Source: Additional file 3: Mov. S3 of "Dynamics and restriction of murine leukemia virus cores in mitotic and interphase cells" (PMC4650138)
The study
The authors use live-cell fluorescence microscopy to follow labelled murine leukemia virus particles in cultured cells at different stages of the cell cycle, and ask how the particles enter the cells and travel inside them.

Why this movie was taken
It is a reference recording of endosomes, to be compared with the tracks of virus particles filmed separately. The caption mentions no virus or drug treatment. The cells are U/R cells (human U2OS osteosarcoma cells that express the MLV receptor; the main text says simply U2OS), transfected with a plasmid for FYVE-GFP and filmed two days later. FYVE-GFP (green) marks endosomes; it is the only marker, so nuclei, microtubules and cell borders are not separately labelled. Single panel, 120 frames at 1 frame per second; the printed clock (min:s) runs from 00:00 to 01:59. Scale bar 10 µm.

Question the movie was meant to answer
How do the marked endosomes in these cells look and behave over about two minutes?

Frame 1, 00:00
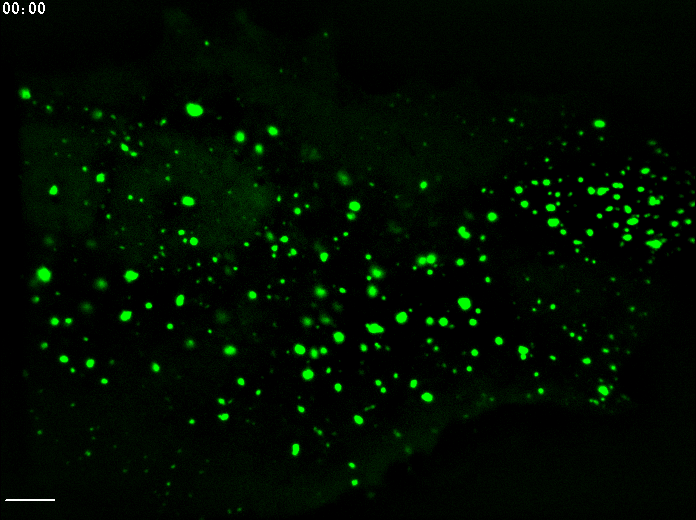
These U2OS cells are sorting internalised cargo through early endosomes, which the FYVE-GFP probe makes visible. From other work, the lipid kinase Vps34 makes PI3P on early endosomal membranes. FYVE domains bind this lipid, so a bright spot reports a PI3P-rich membrane rather than any particular cargo. Such endosomes typically receive vesicles from the plasma membrane, fuse with one another, send cargo back to the surface or on toward lysosomes, and alternate between jiggling in place and runs driven by dynein or kinesin along microtubules. Filming once per second should show which of these behaviours occur here, as a baseline for judging whether virus tracks resemble endosome traffic.

At the start, well over a hundred endosomes are spread through the cytoplasm, with faint probe between them, so much of the FYVE-GFP appears membrane-bound. They range from barely resolved dots to bodies about 2–3 µm across, though glare from bright spots exaggerates size. The large ones may reflect earlier fusions or probe overexpression, which can enlarge endosomes. Some touch or form lobed pairs, which could be docking, fusing or merely overlapping. A dense group of mostly smaller endosomes at one side probably belongs to a neighbouring cell. A single frame cannot show movement.

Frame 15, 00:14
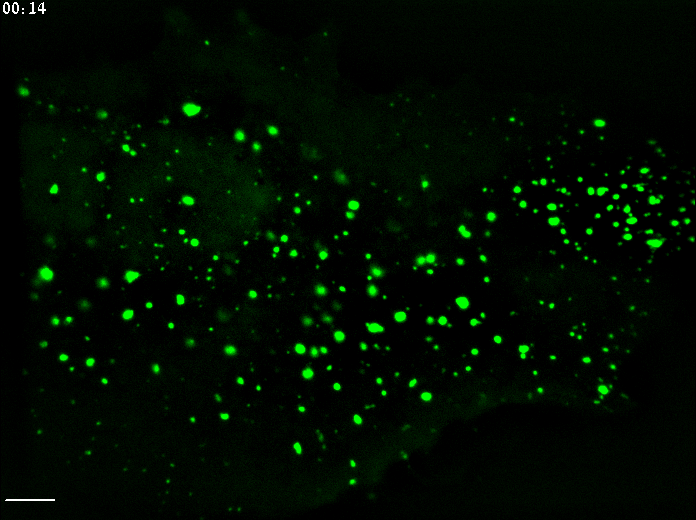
Most endosomes are confined rather than travelling. Over 14 s, the large bodies shift by only about 0.3–0.7 µm and keep their neighbours, whereas a sustained microtubule run at typical motor speeds, around 1 µm/s, would carry them well over 10 µm. Large endosomes are probably held back by crowding, actin or opposing motors, though no marker here distinguishes these.

A few small endosomes do travel. In the lower left part of the main cell, one faint endosome sits still until about 00:11, then covers about 4.5 µm toward the cell's interior by 00:14. At about 1.5 µm/s, this fits a motor run along a microtubule. In the left part, a short streak appears in one group by 5 s and stays as a linked pair of dots; it could be a PI3P-bearing tubule or two endosomes in line.

Several touching pairs remain distinct, so contact or overlap does not lead quickly to fusion. Bound and diffuse probe both dim by about 5%, which fits bleaching better than PI3P loss, since lost PI3P would release probe into the cytoplasm.

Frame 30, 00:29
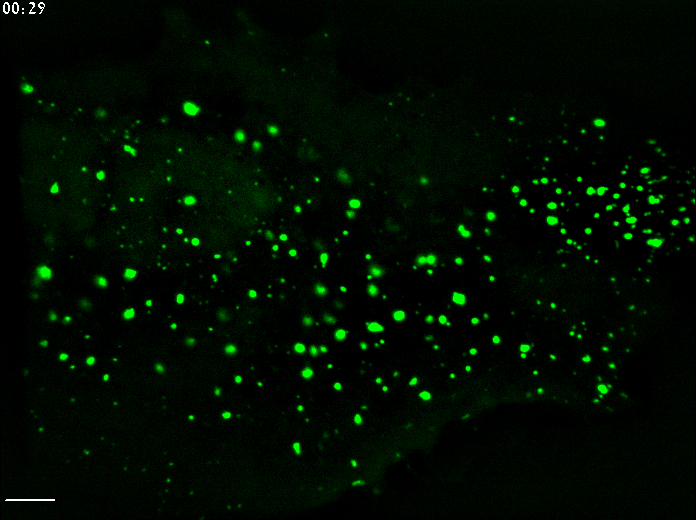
An endosome in the neighbouring cell now appears to split and send a carrier away, while most endosomes stay confined. There, a small endosome touches a larger one at about 00:17, stretches into a rod roughly 2 µm long by 00:20 and is in two pieces at 00:21. One piece stays; the other follows a curved path with one sharp turn back, covering about 11 µm in 7 s. Stretching followed by a gap fits fission under motor pull better than chance overlap; in other work, motor tension supports fission of endosomes (PMC4021352).

Two small endosomes run in the lower left of the main cell. The faint one seen earlier covers about 8 µm more by 00:19, and a brighter one goes about 6.5 µm inward between 00:12 and 00:19, both near or above 1 µm/s.

Shape changes are reversible elsewhere. One of the largest endosomes puts out a short bud at about 00:21 that is gone by 00:29. Near the middle of the cell, a round endosome gains a small tail by about 19 s and keeps it, perhaps a tubule or a tethered small endosome. In the upper left, two neighbours close up by about 24 s and remain one elongated body, docked or overlapping.

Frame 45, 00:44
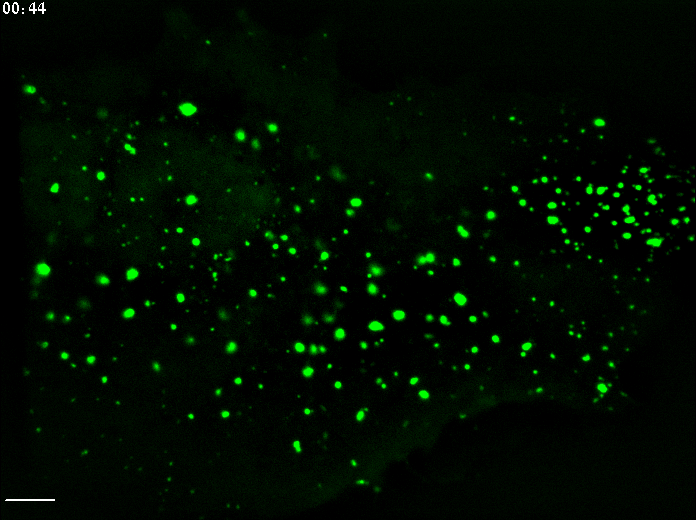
Motor-driven transport shows clearly in two small endosomes, against an otherwise confined population. On the neighbour-facing side of the main cell, one stays almost still until about 36 s, travels roughly 6 µm away from the cell's middle by 42 s, then stops. Its speed of about 1 µm/s and nearly straight path fit a motor run along a microtubule. An outward run would suggest kinesin, but the microtubule's polarity is unknown here. In the lower part of the cell, a fainter, elongated endosome sets off at about 39 s and covers about 5 µm inward by 44 s, still moving.

Left of the middle, an elongated endosome stretches, becomes two-lobed and by 42 s is a body with a separate dot about 1 µm away. This looks like fission, though two touching endosomes drawing apart would look similar. The tailed endosome near the middle looks round again, with one or two dots still lying below it at 44 s. The tail was therefore more likely a small endosome coming loose than membrane absorbed. The upper-left pair again shows two lobes, so the fusion suggested at 29 s now looks less likely than reversible docking or overlap.

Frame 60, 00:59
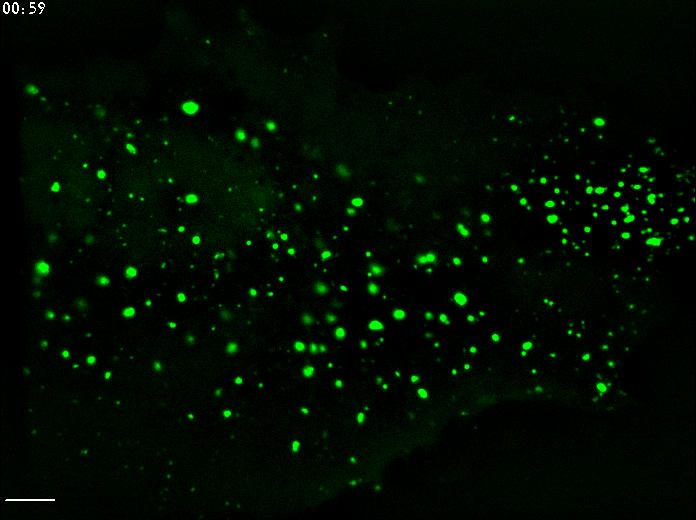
Most endosomes show only local motion over these 15 s, but small ones keep running. In the left part of the main cell, a small endosome moves about 3.5 µm between 00:44 and 00:48. A second, from about 5 µm beyond it, then travels about 8 µm in 5 s and stops by 00:50 within about 1 µm of where the first had started. Both probably use the same microtubule or bundle. The elongated endosome in the lower part of the cell goes on for another 4–5 µm until about 00:51.

On the neighbour-facing side, one small endosome creeps about 1.5 µm toward the cell's middle, at roughly 0.1 µm/s. It could be diffusing, carried by moving cytoplasm or hauled against resistance. A nearby endosome shifts by a similar amount the opposite way, which argues against drift of the whole cell.

Left of the middle, the dot that had separated meets a curved, rod-like endosome by about 00:52 and the group then links up with the dot's former partner, so separation and contact alternate. The upper-left pair closes up again by about 52 s. Above the middle, another endosome dims sharply by about 52 s while shifting roughly 2 µm; it has probably left the focal plane.

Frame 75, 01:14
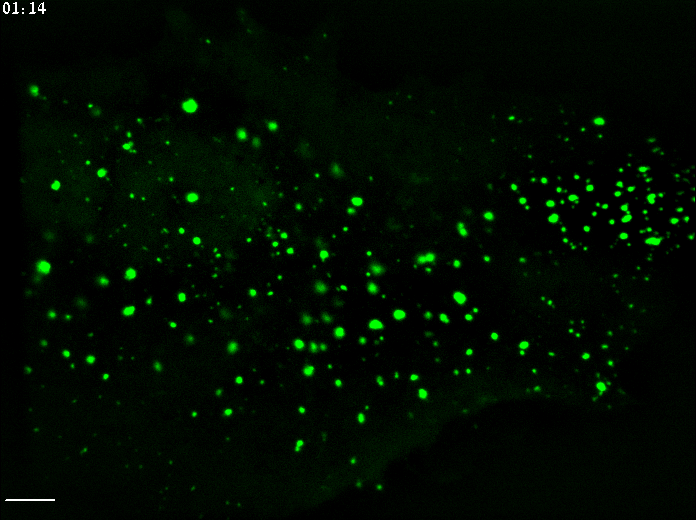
An endosome in the left part of the main cell now appears to divide. Round at about 01:05, it stretches to roughly 2.5 µm by 01:13, and one second later a small fragment lies about 3.6 µm from the remaining body. Steady stretching followed by a clean gap fits fission of a tubule, probably pulled along a microtubule, better than two overlapping endosomes drifting apart. No coat or cargo is labelled, so what the fragment carries is unknown.

In the neighbouring cell's cluster, one of two adjacent endosomes slides past its partner from about 01:00, travels on toward the main cell and stops by about 01:09. It covers about 6 µm, reaching about 0.8–1 µm/s and then slowing, which fits a motor run ending as motors detach or meet opposition. At about 2 µm long, it is not among the smallest, so size alone does not prevent a run. The partner stays in place, so drift cannot explain the move, and close contact here ends in separation rather than fusion.

In the upper left, the elongated body now looks like a compact endosome with small dots beside it. Near the lower edge, an elongated endosome shows two lobes; it could be dividing, or two endosomes may only be touching.

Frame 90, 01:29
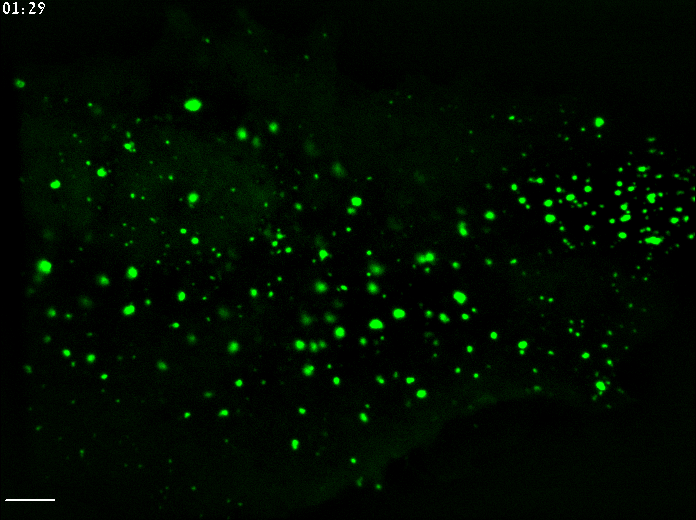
Several endosomes are in transit, although most remain confined. The fragment released at 01:14 moves about 4.5 µm further by 01:17, then rests beside another small endosome without visibly fusing. Above the middle of the main cell, a small endosome leaves its place at about 01:18 and goes about 6 µm outward by 01:29, dimming as it goes. In the left part, an elongated endosome sets off at about 01:22 and has covered about 3.5 µm by 01:29. Both average 0.4–0.6 µm/s, slower than the earlier runs, so motors may be pausing or working against resistance.

One medium-sized body at the upper left creeps outward by roughly 3 µm in 15 s, at about 0.2 µm/s. It had crept slightly inward before, so its direction has reversed. Opposing motors, or local cytoplasmic or cortical flow, could do this; nearby endosomes barely move, so whole-cell drift is unlikely.

Near the lower edge, the two-lobed endosome is again a single, slightly elongated body, so division there looks less likely than changing overlap. In the upper left, small dots gather just beneath a round endosome from about 01:22, and it has a short tail at 01:29. This could be a tethering vesicle or a tubule, but neither cargo delivery nor fusion is shown.

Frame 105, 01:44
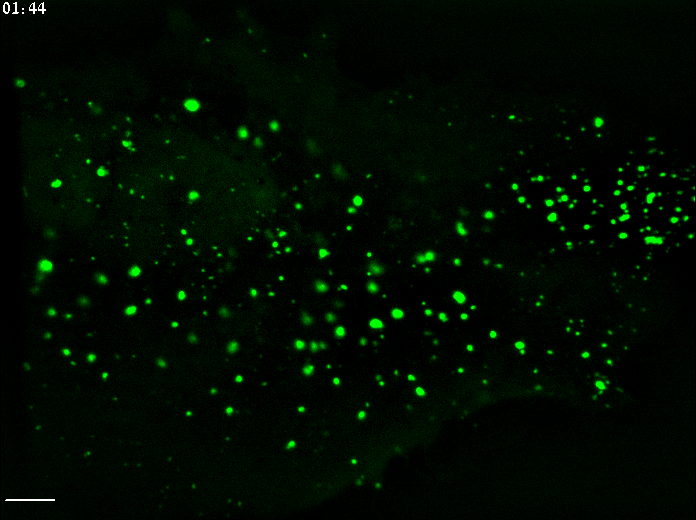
One endosome now makes a sustained journey across the left part of the main cell, while most stay confined. The elongated endosome that set off at about 01:22 covers about 9.5 µm more by 01:43, making about 13 µm in all, then stops. It averages about 0.7 µm/s here, with bursts above 1 µm/s and slower stretches, and stays elongated along its path. This fits motors pulling it along a microtubule with brief pauses. It passes close to a rounder endosome at about 01:40 without merging, and that one then shifts about 2 µm in turn.

Other moves are brief. In the lower, neighbour-facing part, a small endosome jumps roughly 2 µm toward the cell edge by about 01:32, then drifts back over 1 µm; the return could be an opposing motor, elastic recoil or diffusion. Nearer the neighbour, another creeps about 3 µm toward the cell's middle, mostly before 01:36. In the lower left, two adjacent endosomes shift about 1 µm in the same direction, suggesting local flow or a shared attachment.

The outward creep at the upper left has stopped. Probe brightness is now about 23% below the start, in the cytoplasm as well as on endosomes. That fits bleaching rather than PI3P loss, which would raise the diffuse pool.

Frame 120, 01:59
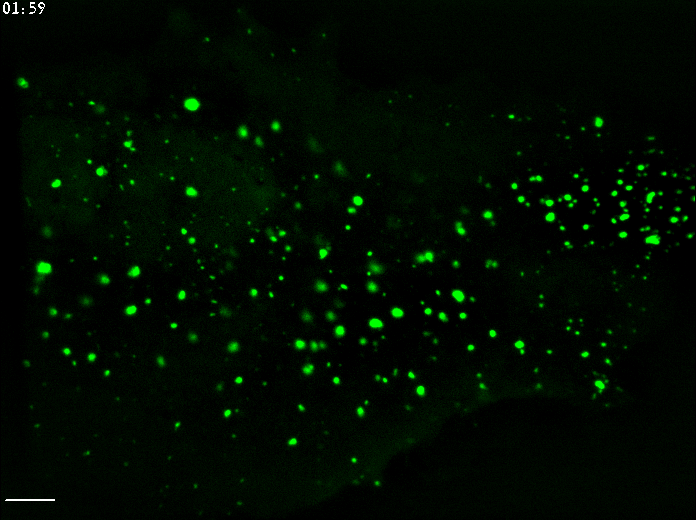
Short motor-driven runs continue among the small endosomes, while the larger ones stay confined. In the lower, neighbour-facing part of the main cell, a small endosome sits almost still until about 01:52, stretches by 01:54, meets a fainter dot by 01:56 and carries on past it toward the cell edge. It covers about 5 µm by 01:59 at about 0.8 µm/s, leaving the dot in place, so contact did not hold it. Right of the middle, another small endosome beneath a bright pair stretches at about 01:55 and moves about 4 µm in 4 s, leaving a faint dot near its start that may be detached membrane. In the lower left, a third holds still until about 01:56, then moves about 3 µm outward, again close to motor speed.

Nearer the neighbour, two small endosomes close from about 3 to 1 µm apart yet stay distinguishable, fitting tethering or chance crowding.

Over two minutes, the baseline is persistent PI3P-marked membranes, mostly local motion, reversible contacts, slow creep, occasional splitting and, in a small minority, runs of about 3–13 µm. Virus tracks resembling this would be compatible with endosomal transport, but motion alone could not prove it.

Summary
Vps34 makes PI3P on early endosomes, and FYVE-GFP binds this lipid, so the probe follows the membranes that sort internalised cargo. At 00:00 well over a hundred endosomes, from barely resolved dots to bodies apparently 2–3 µm across, fill the cytoplasm of the main cell. A neighbour, probably a separate cell, holds a denser cluster of mostly smaller ones. For the full two minutes most endosomes jiggle locally, and the large bodies keep their neighbours.

Runs near 0.5–1.7 µm/s break this pattern throughout: about 13 µm by a faint endosome at 00:11–00:19, 6 µm at 00:36–00:42, 10 µm at 00:39–00:51, 6 µm in the neighbour at 01:00–01:09, 13 µm at 01:22–01:43, and 3–5 µm in three small endosomes after 01:52. These fit motors pulling along microtubules, then detaching or being opposed. Slower creep may reflect hauling against crowding or cytoplasmic flow. Endosomes repeatedly touch, and no complete fusion is proven, but two stretch and split as fission would require, at 00:17–00:21 and 01:05–01:14. Bound and diffuse probe dim together by about 24%, which fits bleaching rather than PI3P loss.

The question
The movie answers the question clearly as description and partly as mechanism. The marked endosomes are numerous, round to lobed and varied in size. They mostly stay confined, with reversible contacts, and a small minority run for several micrometres. Other work finds the same in early endosomes marked with Rab5: they mainly move short distances, with occasional longer, faster excursions (PMC3167862). Frames 00:00, 00:29, 00:59, 01:29 and 01:59 show large endosomes persisting near their starting places; 00:36–00:42 and 01:22–01:43 show the clearest runs. The population also shifts together by about 1 µm over two minutes, which short tracks should allow for. Without a microtubule marker, motor use and direction remain inferred, and without cargo, sorting is unseen. One frame per second also hides faster bursts. Two cells in one focal plane give a limited baseline. Virus tracks could resemble these movements without the virus being inside endosomes, so co-labelling is needed.

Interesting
1. The long runs are made by small or medium endosomes. Yet the typical endosome of any size moves only about 0.2 µm in 14 s, so most small ones are confined too; only the most mobile tenth of small ones clearly outpaces the large. Crowding, actin or opposing motors may hold large ones back. Confidence is moderate, since small dots are easily swapped or lost. Tracking speed against size, with a microtubule marker and brief nocodazole or latrunculin treatment, would test this.

2. Endosomes stretch into rods, split, and one piece then runs at about 1.5 µm/s. Motor pull may help the split, as motor tension does in other work on endosomes (PMC4021352). Confidence is moderate, because two linked endosomes drawing apart would look similar. Imaging with a tubule coat such as a sorting nexin, a recycling cargo and dynein inhibition would test this.

3. Neighbouring endosomes touch and separate repeatedly, as the upper-left pair does between 00:24 and 01:14. Tethering without fusion could explain this. Confidence is low to moderate, because overlap in depth looks similar. Fast three-dimensional imaging with two differently labelled cargoes would show whether contents mix.

4. The two cells differ in endosome size and spacing: the neighbour's are mostly smaller and densely clustered. Different probe expression, cell shape or cell-cycle stage could be responsible. The difference is clear, but its cause is unknown, with only one cell of each kind. Sorting many cells by probe level, alongside EEA1 staining in untransfected cells and cell-cycle markers, would separate these causes.

